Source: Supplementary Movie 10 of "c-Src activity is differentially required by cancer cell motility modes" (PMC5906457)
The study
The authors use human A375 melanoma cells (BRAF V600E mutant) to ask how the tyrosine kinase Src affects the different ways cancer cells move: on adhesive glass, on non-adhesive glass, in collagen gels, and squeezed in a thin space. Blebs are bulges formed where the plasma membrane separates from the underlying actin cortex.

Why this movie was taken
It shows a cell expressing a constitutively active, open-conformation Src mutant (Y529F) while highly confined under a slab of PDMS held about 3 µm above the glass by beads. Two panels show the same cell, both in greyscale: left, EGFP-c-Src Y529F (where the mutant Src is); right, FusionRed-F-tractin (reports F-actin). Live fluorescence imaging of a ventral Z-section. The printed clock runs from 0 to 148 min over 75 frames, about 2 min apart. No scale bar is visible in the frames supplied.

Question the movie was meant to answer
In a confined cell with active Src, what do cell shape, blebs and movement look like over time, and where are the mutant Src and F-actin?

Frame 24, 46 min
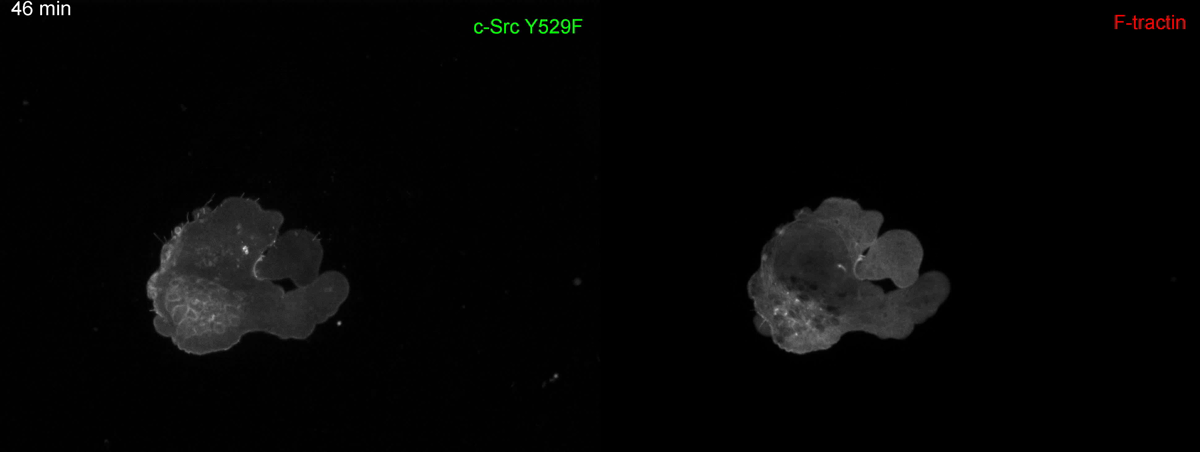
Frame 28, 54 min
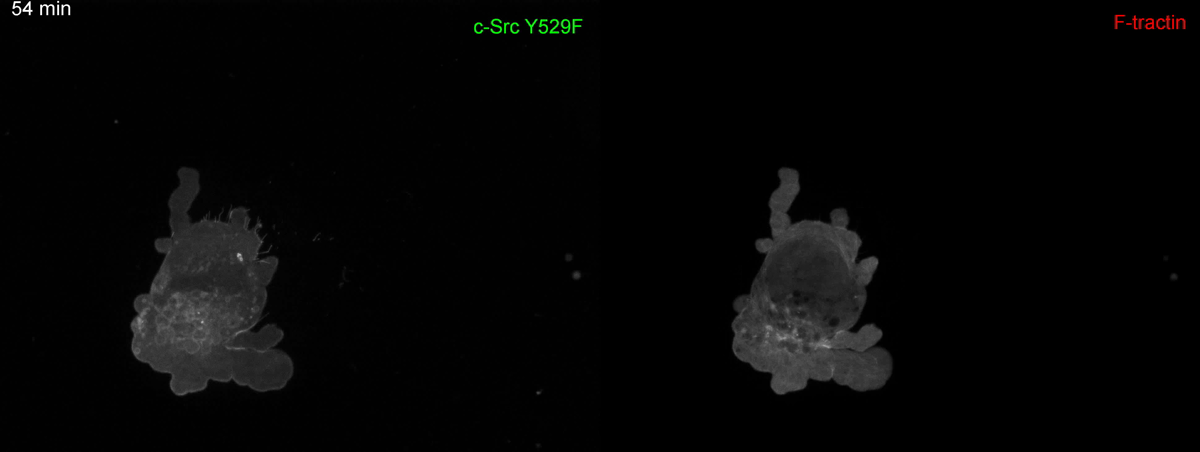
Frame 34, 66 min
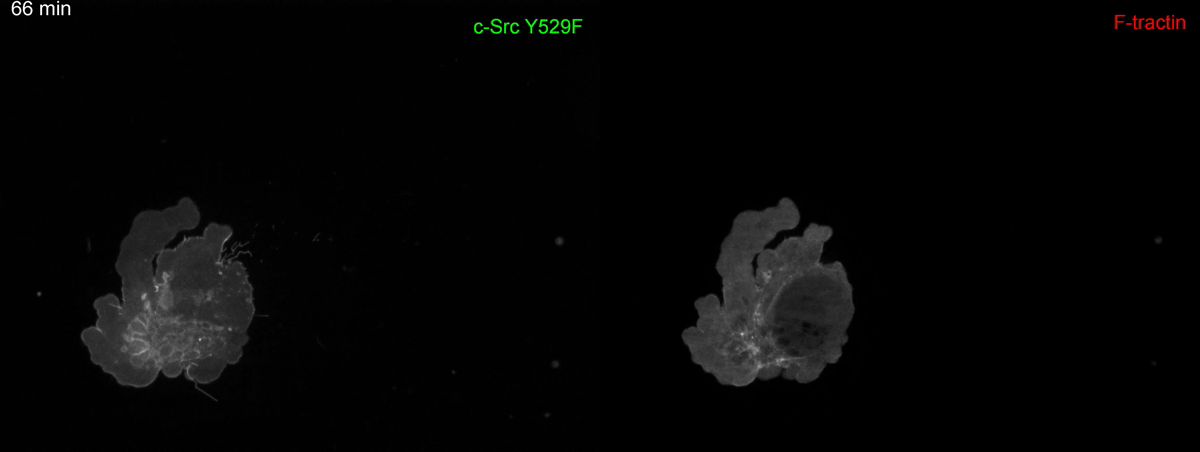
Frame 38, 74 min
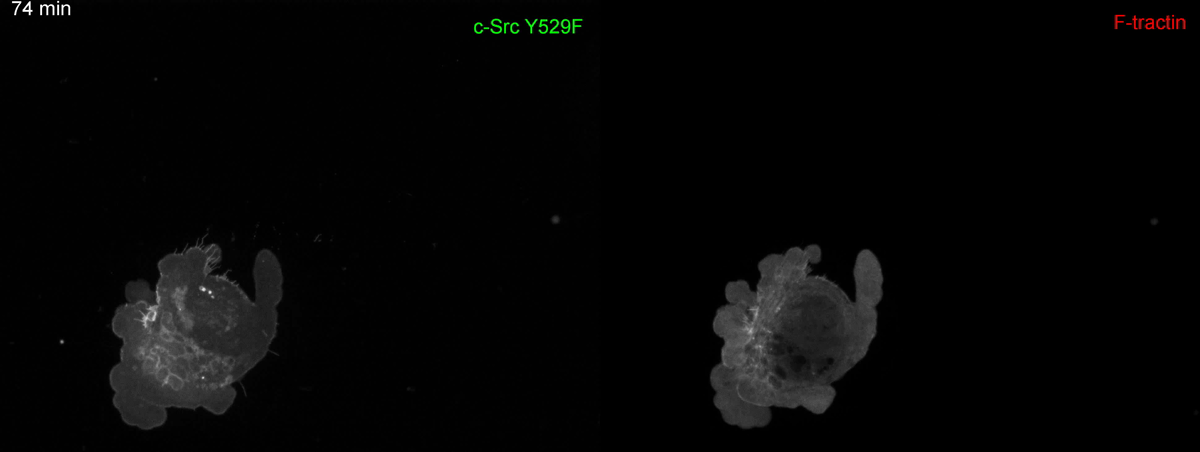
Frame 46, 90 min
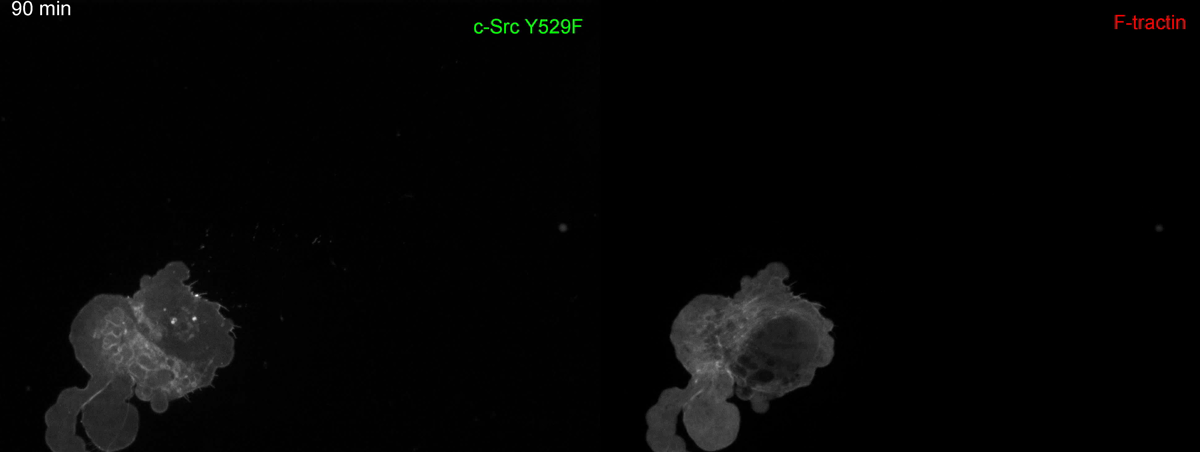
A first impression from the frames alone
Net drift follows the organelle-rich side of the nucleus rather than the largest bleb. Seen in the frames: the nucleus moves mainly downward while the Src mesh and F-tractin puncta lie below it. It moves mainly left after about 74-80 min, as that cluster comes to lie at its left. Large arms point elsewhere, and at 28, 66, 124 and 148 min the nucleus moves away from the dominant arm. Inference: the cell may have a slow internal polarity axis, perhaps centrosome and recycling membranes ahead of the nucleus, that survives multipolar blebbing and biases small steps. If so, active Src may uncouple blebs from polarity rather than abolish polarity. Reverse causation is possible, because movement or attachment could place organelles ahead of the nucleus.

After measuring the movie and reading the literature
Nucleus trails its membrane-rich side, not the blebs
In one squeezed melanoma cell with permanently active Src (1 of 4 cells measured), the nucleus drifted for over two hours toward the side where internal membranes were gathered while the biggest bulges mostly pointed elsewhere, probably because the nucleus was trailing the rest of the cell body.

The tests that would settle the main idea cannot be run here: there is no Golgi, centrosome or nuclear marker, no microtubule perturbation, and only two confined cells with active Src. The one decisive test that could be run, whether the organelles swung independently before the nucleus turned, came out against the idea.

A melanoma cell squeezed under a slab usually travels behind one large bleb. This cell, with permanently active Src, throws arms in many directions, and the first reader proposed that its nucleus follows the side where internal membranes gather.

As a description of one cell, that holds. The nucleus travels a smooth arc of about 300 px; debris on the glass stays fixed from frame 31. The vector from nucleus to Src-labelled membranes has mean cosine 0.77 with the next ten minutes of nuclear movement and 0.90 with movement 16 minutes later. The largest arm gives -0.35 and the sum of all blebs -0.20 to -0.30. At 3 of the 4 named times the nucleus moves away from the main arm; at 124 min it moves sideways.

The interpretation shrinks under testing. At the only large bend the membrane axis turned about 22 minutes before the nucleus. Yet in frames 20-35 the membranes moved almost exactly as the body centre did, while the nucleus moved down past both. The lead is therefore relative motion of nucleus and body. Body offset predicts later nuclear motion nearly as well as the membranes (0.81 against 0.91), and the nucleus's own previous step does better at lag 0 (0.89 against 0.79). Whole-cell motion follows weakly (0.32-0.37), and agreement decays in the last half hour. In favour of the membranes, they still beat the body centre in a joint fit (R2 0.60 against 0.24).

None of three testable movies repeats it cleanly. In the second active-Src cell (S12) the nucleus shuttles, away from the organelles and then back. With wild-type Src (S9), alignment is 0.65 and later -0.05. With kinase-dead Src (S13), the nucleus enters the leader bleb and the bright organelles stay behind.

The paper plots non-persistent tracks and endomembrane localization but never compares the two. In RPE1 cells a nucleus-Golgi axis aligns with migration without predicting it. What remains new is one blebbing cell whose nucleus trails an organelle-rich body while its blebs point elsewhere. Steering, and Src uncoupling blebs from polarity, are untested.

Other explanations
1. Instructive polarity axis (centrosome or recycling membranes steer): for, about 22 min lead at one bend and mesh better than body centre; against, the lead is accounted for by relative nuclear and body motion, no marker, no perturbation, no clean repeat in 3 movies. About 0.08.
2. Chance alignment of slowly varying directions: for, only two or three independent directions, a constant direction already gives 0.66 and circular-shift p is 0.08; against, rotation nulls p 0.02-0.03 at lag 0. About 0.2.
3. Mean reversion of the nucleus in a bounded cell: for, fits the sign pattern in S12 (negative past, positive future); against, past alignment in S10 is positive (0.52), and a static-mass simulation (0.16-0.22 ahead) falls short of S12 too (0.48-0.64). About 0.07.
4. Movement places organelles ahead: past-lag alignment is weaker than future, but one bend cannot exclude it. About 0.05.
5. Artefact: debris fixed, intensity stable; a ventral section may miss organelles above the nucleus. Small.

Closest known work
Nearest, PMC8963884 (opened): in RPE1 cells the nucleus-Golgi axis aligns with migration (17 cells) but does not predict direction and follows protrusions with a delay. Same alignment of axis and movement. What is left as new: one confined blebbing cell in which blebs do not align; the apparent lead is one bend and has a geometric explanation.
PMC9179490 (opened): Dictyostelium keeps its centrosome behind the nucleus; it states that slow mesenchymal-like cells place it in front and fast amoeboid immune cells behind. The S13 cell resembles the latter, though without a centrosome marker.
PMC4522647 (opened): A375 cells migrate toward the leader bleb; membranous organelles are largely excluded from it and stay in the cell body. Fits S13. No organelle-axis test in the passages read.
Abstract only: PMC6015082 (MT1-MMP stores around the centrosome ahead of the nucleus in confined tumour cells), PMC7265309 (microtubules and protrusion retraction in dendritic cells), PMC13364714 (EGFR-PI3K gradients polarize leader blebs).

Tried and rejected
Stage drift: rejected from frame 31 on by fixed debris. An independent swing of the organelles at the bend: not supported, they moved with the body centre. Largest arm and the sum of all blebs as predictors in S10: both rejected; 10-frame averaging of the bleb sum does not help (-0.28). The measure is not blind, since it gives positive values for bleb direction in S9 (0.34) and S13 (0.19). Mesh from the body centre: fails for nuclear motion. The S13 arm angle in its last third is unreliable because the nucleus is then inside the leader bleb; frames 28-40 were read by eye.

